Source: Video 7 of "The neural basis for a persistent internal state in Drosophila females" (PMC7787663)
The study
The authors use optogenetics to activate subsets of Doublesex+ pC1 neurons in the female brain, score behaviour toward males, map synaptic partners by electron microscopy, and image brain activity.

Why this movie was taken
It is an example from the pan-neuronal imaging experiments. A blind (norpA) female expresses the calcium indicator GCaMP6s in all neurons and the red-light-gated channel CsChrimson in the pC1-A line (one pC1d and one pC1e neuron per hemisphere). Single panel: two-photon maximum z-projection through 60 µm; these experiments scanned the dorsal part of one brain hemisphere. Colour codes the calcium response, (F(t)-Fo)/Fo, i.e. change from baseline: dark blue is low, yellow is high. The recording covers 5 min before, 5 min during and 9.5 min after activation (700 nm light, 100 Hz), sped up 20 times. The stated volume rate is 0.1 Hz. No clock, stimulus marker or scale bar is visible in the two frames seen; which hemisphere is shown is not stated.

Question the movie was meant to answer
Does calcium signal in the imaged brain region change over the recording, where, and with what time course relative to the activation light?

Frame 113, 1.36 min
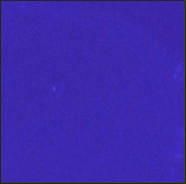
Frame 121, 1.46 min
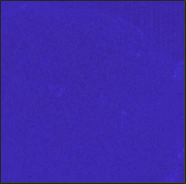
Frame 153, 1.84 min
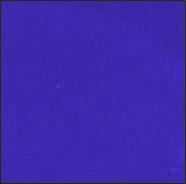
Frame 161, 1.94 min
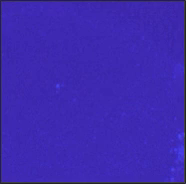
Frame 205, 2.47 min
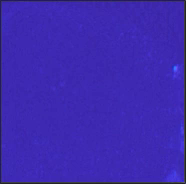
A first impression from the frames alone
The recurring spontaneous 'unit' may be two neurites that fire in different combinations. My notes treated all these bouts as one unit with one form. Compared side by side, they differ. At 1.10 and 19.50 min the visible process leaves the patch, and at 19.50 the cluster is barely raised. At 9.12, 10.72 and 13.36 min a different process leaves the far side of the cluster and curves back under it, while the patch's own process is weak or absent. At 15.04 min both are faintly visible. So at least two arbors, or two branches of one large cell, can be active together or separately. The cluster-side process is the clearer one in sampled bouts from about 9 to 13.4 min, and the patch-side one in the early and last bouts. I infer that pC1-A activation may have shifted which partner dominates for several minutes. A depth change could also bring one process into view and hide the other.

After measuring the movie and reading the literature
Two fibres share bursts; their balance shifts temporarily
In one fly's brain, two thin fibres that seemed to fire in changing combinations brighten in the same short bursts, but which of them is brighter shifts around the time of stimulation and drifts back over about ten minutes, for a reason one recording cannot settle.

This is one fly, one movie and ten bouts, without raw stack or light-only control, so cause cannot be decided here.

A granular cluster and a neighbouring patch brighten together in short bouts before, during and after pC1-A activation. The first reader saw different processes leaving them in different stills, and proposed two elements firing in different combinations, with the balance shifted by the light. These two parts fare differently.

Separate firing is not there. Followed through all 215 distinct images, cluster, patch and patch process rise in 9 of 9 clear bouts outside the light-onset response, and the cluster process in 7 of 7 after light onset; in the two earlier ones it is faint but above control masks. No part rises alone above 5 SD. Cluster and patch correlate at 0.95, while a medial cluster with its own bouts correlates at about zero, so the measure can see independence.

Some of the apparent combinations come from the moment chosen. The patch process is late relative to the cluster in 10 of 10 bouts, by about half an image. At 10.72 and 13.26 min it has not yet risen; in the next images it has. The delay could be slower calcium build-up or plane timing within a volume.

Timing is not the whole story. Taking each bout's peak, the ratio of cluster process to patch process is 0.66 and 0.37 before light, 2.80, 1.14 and 3.03 during, then 2.41, 1.63, 0.88, 1.02 and 0.46. The decline over the last six bouts appeared in 8 of 8 measure and mask variants; the clean split into middle and outer bouts in only 4 of 8. Amplitudes of the two processes do not covary (rho 0.10), which counts against treating them as one rigid unit.

So the reader's inference of a shift lasting minutes has some support as a pattern. Its cause is untested. Edges brightened and texture changed after light, as axial drift would give; yet the balance came back while those signals stayed high and showed no correlation with it. The baseline rests on one complete bout, and the test was chosen afterwards. Heating, light and state change remain open.

One branched neuron and a few coupled neurons fit about equally; the apparent link between the paths lies on an image discontinuity. The source figures of this imaging do not show the unit. Spontaneously active arbor-plus-tract units are known in fly imaging; only the shifting, returning balance is left as possibly new.

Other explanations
1. Two elements that fire separately (reader's main claim): about 5%. Against: 0 solo volumes above 5 SD, 9 of 9 shared bouts.
2. Two coupled cells with common drive: about 45% as cellular basis. For: separate paths, lag in 10 of 10, uncorrelated amplitudes. Against: nothing decisive.
3. One branched cell with unequal branches: about 45%. For: correlation map from any seed shows the unit. Against: amplitudes do not covary; the apparent link at y=148 lies on a strong horizontal discontinuity (3.1x median row), so continuity is unproven.
4. Axial drift or registration causes the balance shift: about 50%. For: lateral edge 0.025 to 0.17-0.26 after light, cluster texture changes, row seam. Against: the balance returns while rim and edge stay high or rise; rho with the balance 0.14 and 0.26, p 0.70 and 0.47, n=10. These proxies may also reflect real activity, so this is weak.
5. pC1-A activation shifts the balance for minutes: about 20%. For: time course, declining in 8 of 8 measure variants after about 9 min. Against: essentially one sound pre-light bout, one bout during light at 1.14, one fly, no control.
6. Light, heating or state change unrelated to pC1-A: about 20%, untested.
7. Noise or compression for the bouts: under 2%.

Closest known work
PMC6395010 (opened by keyword) is nearest: pan-neuronal fly imaging whose functional components match neuropils or neuron types, including projection-neuron components spanning antennal lobe, calyx and lateral horn that are spontaneously active; it warns that several neurons may share one component. Same: spontaneous co-active arbor-plus-tract units. Left as new: minutes-spaced bouts of this unidentified unit, a late process, and a balance that shifts and returns.
PMC7787663 (source, opened by keyword): minutes-long persistent activity after pC1d/e activation. Same: time scale and stimulus. Differs: no spontaneous unit, no balance.
PMC7541083 (opened by keyword): activity can stay local within the APL neuron, precedent for uneven parts of one cell. Differs: evoked responses, identified cell.
PMC10168698 (opened by keyword): components matched to candidate neuron types during walk.
PMC6664352 (abstract only): calcium time courses differ between soma, axon and dendrite.

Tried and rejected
- Separate or alternating firing: rejected.
- My first conclusion that the combinations are only sampling of bout phase: withdrawn in part; whole-bout peaks also differ.
- A fixed cluster-process-first order: withdrawn; leads the cluster in 5 of 10.
- Pre-light cluster process as spill-over only: not supported (13-14 versus 2-6 in controls), but a right-flank control reached 25 and 15 in the 6.2 and 7.9 min bouts, so those two are contaminated.
- Cluster-process/cluster ratio, both pre-light bouts lowest of 10 (p = 0.022): kept as weak, n = 2 and one truncated.
- Drift proxies against balance: no correlation, proxies imperfect. In-plane shift at most 1.4 px.
- Lag as propagation: not accepted; 60 of 200 um would allow about 0.3 image of plane offset, the mean is about 0.5, and the volume rate is uncertain.
- Simple frame interpolation: successive-difference correlation -0.42 in quiet baseline argues against it there; a late odd/even pattern is unresolved.
- The bright cluster spot rises one image before the OPTO label (34, SD 4), so the label may be late by up to one image.
- Cell identity: searches in checks gave no match.

